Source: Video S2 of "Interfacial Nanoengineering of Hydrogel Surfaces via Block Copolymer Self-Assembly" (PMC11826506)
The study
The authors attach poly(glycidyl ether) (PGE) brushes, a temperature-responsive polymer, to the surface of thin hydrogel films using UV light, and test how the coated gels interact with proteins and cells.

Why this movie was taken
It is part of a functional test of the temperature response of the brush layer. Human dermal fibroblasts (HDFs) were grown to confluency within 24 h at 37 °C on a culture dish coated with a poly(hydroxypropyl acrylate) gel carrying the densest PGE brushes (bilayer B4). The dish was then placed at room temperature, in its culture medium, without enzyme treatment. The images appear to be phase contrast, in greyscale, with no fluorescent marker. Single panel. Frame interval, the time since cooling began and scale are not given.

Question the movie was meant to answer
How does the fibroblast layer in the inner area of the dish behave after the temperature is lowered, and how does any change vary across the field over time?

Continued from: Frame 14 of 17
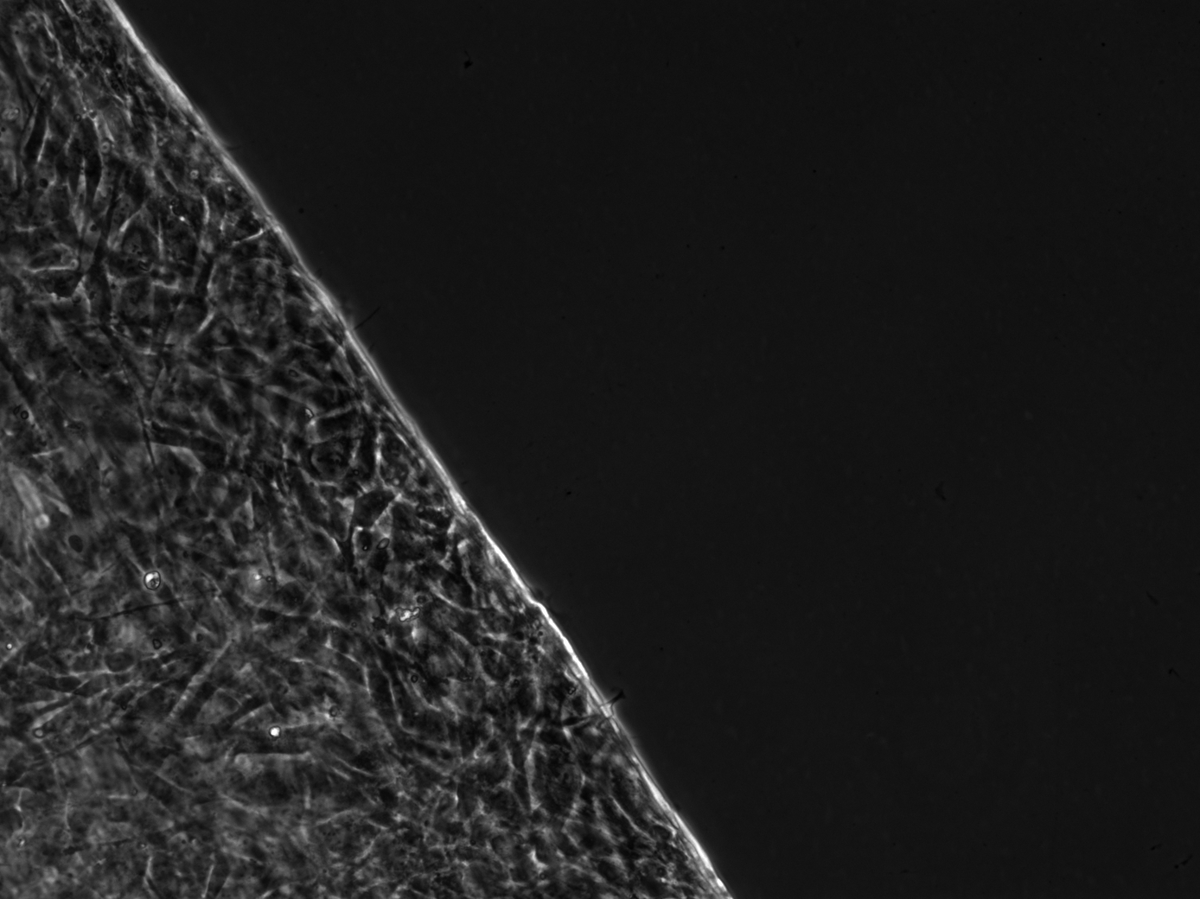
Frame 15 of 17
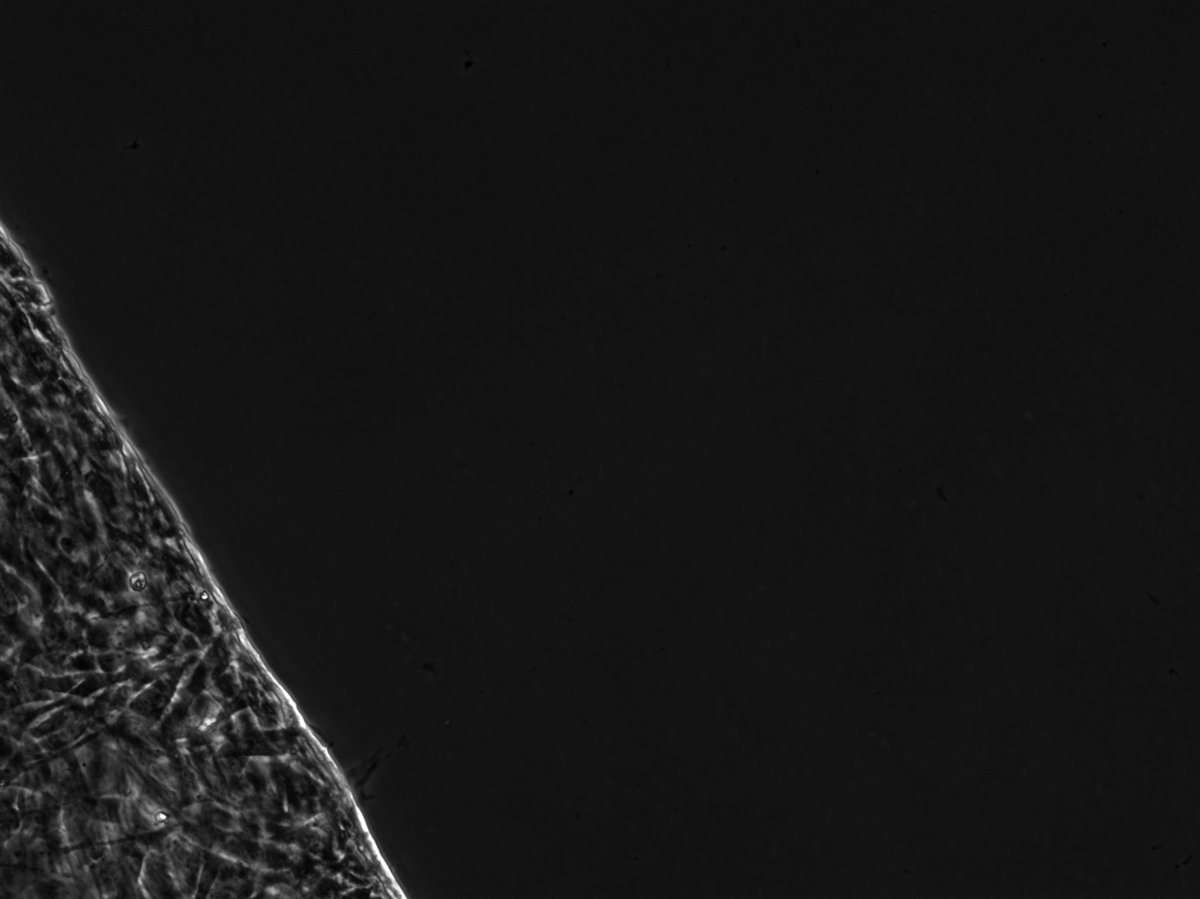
The peel front keeps sweeping through the anchored fibroblasts and now leaves about 86% of the field bare. Specks on the exposed dish stay fixed, so the tissue is moving and the view is not. One end of the front advanced somewhat farther than the other, turning it by about 3 degrees, perhaps because pull or residual adhesion varies along it.

A rounded cell and a broad dark fibroblast that were well ahead of the front are now close to it, yet have shifted only slightly in the peel direction. As in the previous step, cells beside the front move by about one rounded-cell diameter and those farther ahead by much less. This strengthens the earlier inference that strain stays local: cells hold until the fold reaches them, then lift with their neighbours. Continued peeling without visible tearing of the sheet suggests that junctions and matrix are stronger than the weakened hold on the hydrated brush.

Dark, branched strands trail from the fold over the bare surface, longer than the projections of the previous frame but comparable to the strands seen two frames earlier. The remnants those earlier strands left still sit unmoved on the dish. The strands are therefore probably stretched processes or matrix tethers marking a few stronger attachments, rather than threads hanging free. No intact cells remain behind.

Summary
Human dermal fibroblasts, joined by junctions and matrix, left this dish as a cohesive sheet without enzyme. Cooling probably hydrates the brush and weakens the hold of anchoring matrix, so that pull from released tissue can complete detachment. Only frame numbers give timing. At frame 1, released tissue already overlay flat, anchored fibroblasts. By about frame 5 its margin had slid over them and out of the field, and through frame 11 more tissue passed overhead, in steps from less than a tenth to over half of the field's width, while cells below kept their places. The moving tissue lost 2–5% of its area per frame. At frame 12 a fold entered from the side the flap had come from, with bare dish behind it. Nearly two-thirds of the field was bare by frame 14 and about 86% by frame 15; only a corner of tissue remained at frame 16 and none at frame 17. The early gliding and later peeling are best explained as one monolayer turning over on itself: first its free margin passed, then its peel line. Whether contraction, flap weight or medium flow pulled it is unresolved.

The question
The fibroblast layer peels as a continuous sheet rather than rounding up cell by cell. Release is uneven in space: it sweeps across the field as a nearly straight front, bare behind and attached ahead (frames 12–16), until the field is empty of cells. Before that, free tissue glides over cells that remain anchored (frames 1–11). No intact cells were left behind, only specks and small remnants. The movie answers the behaviour and spatial pattern clearly within this field, but timing only partly, because frame interval and cooling time are unknown. It does not show initiation. In the companion movie, which includes the dish wall, the sheet's margin beside the wall folds inward over the layer and a peel line follows, and on other thermoresponsive dishes release also starts at the fringe (PMC9494729). Nor does this movie show that cooling or the brush caused release; that needs dishes kept at 37 °C and uncoated controls. On a related brush, fibroblasts on uncoated plastic did not detach under the same conditions (PMC11577427).

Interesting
First, covered fibroblasts stay put until the front is close, then shift by about one rounded-cell diameter beside it and barely at all a third of a field width ahead. Weakened adhesion alone may be insufficient, with local peeling force needed. I am fairly confident of the localisation, less so of the cause. Traction-force or bead-tracking measurements, with the flap cut away during cooling, would test it.

Second, the flap both travels and shrinks. Between frames 12 and 13 it moved about one and a half times as far as the peel line, close to the twofold lead expected of a fold in a sheet that does not stretch or shrink, with contraction a likely reason for the shortfall. Yet its steps varied ninefold across the movie while its shrinkage varied far less, so local contraction does not set the gliding speed; bursts of peeling elsewhere or medium flow are better candidates. Confidence is moderate, because even frame spacing is assumed. In other fibroblast layers, peeling sheets contract along both axes, and the contraction withstands drugs that alter cytoskeletal remodelling (PMC13274700), so stored tension may matter as much as active pull. Timed wide-field imaging of both edges, with temperature recorded and blebbistatin added to block myosin, could separate these.

Third, dark strands trail from the fold over otherwise clean dish at frames 13 and 15, and small remnants stay fixed where they had lain, including at one strand's tip in frames 16 and 17. They are probably matrix tethers or stretched processes marking stronger adhesions that finally broke; confidence is moderate for attachment, lower for identity. Fibronectin, paxillin and membrane labelling of sheet and dish would identify them.

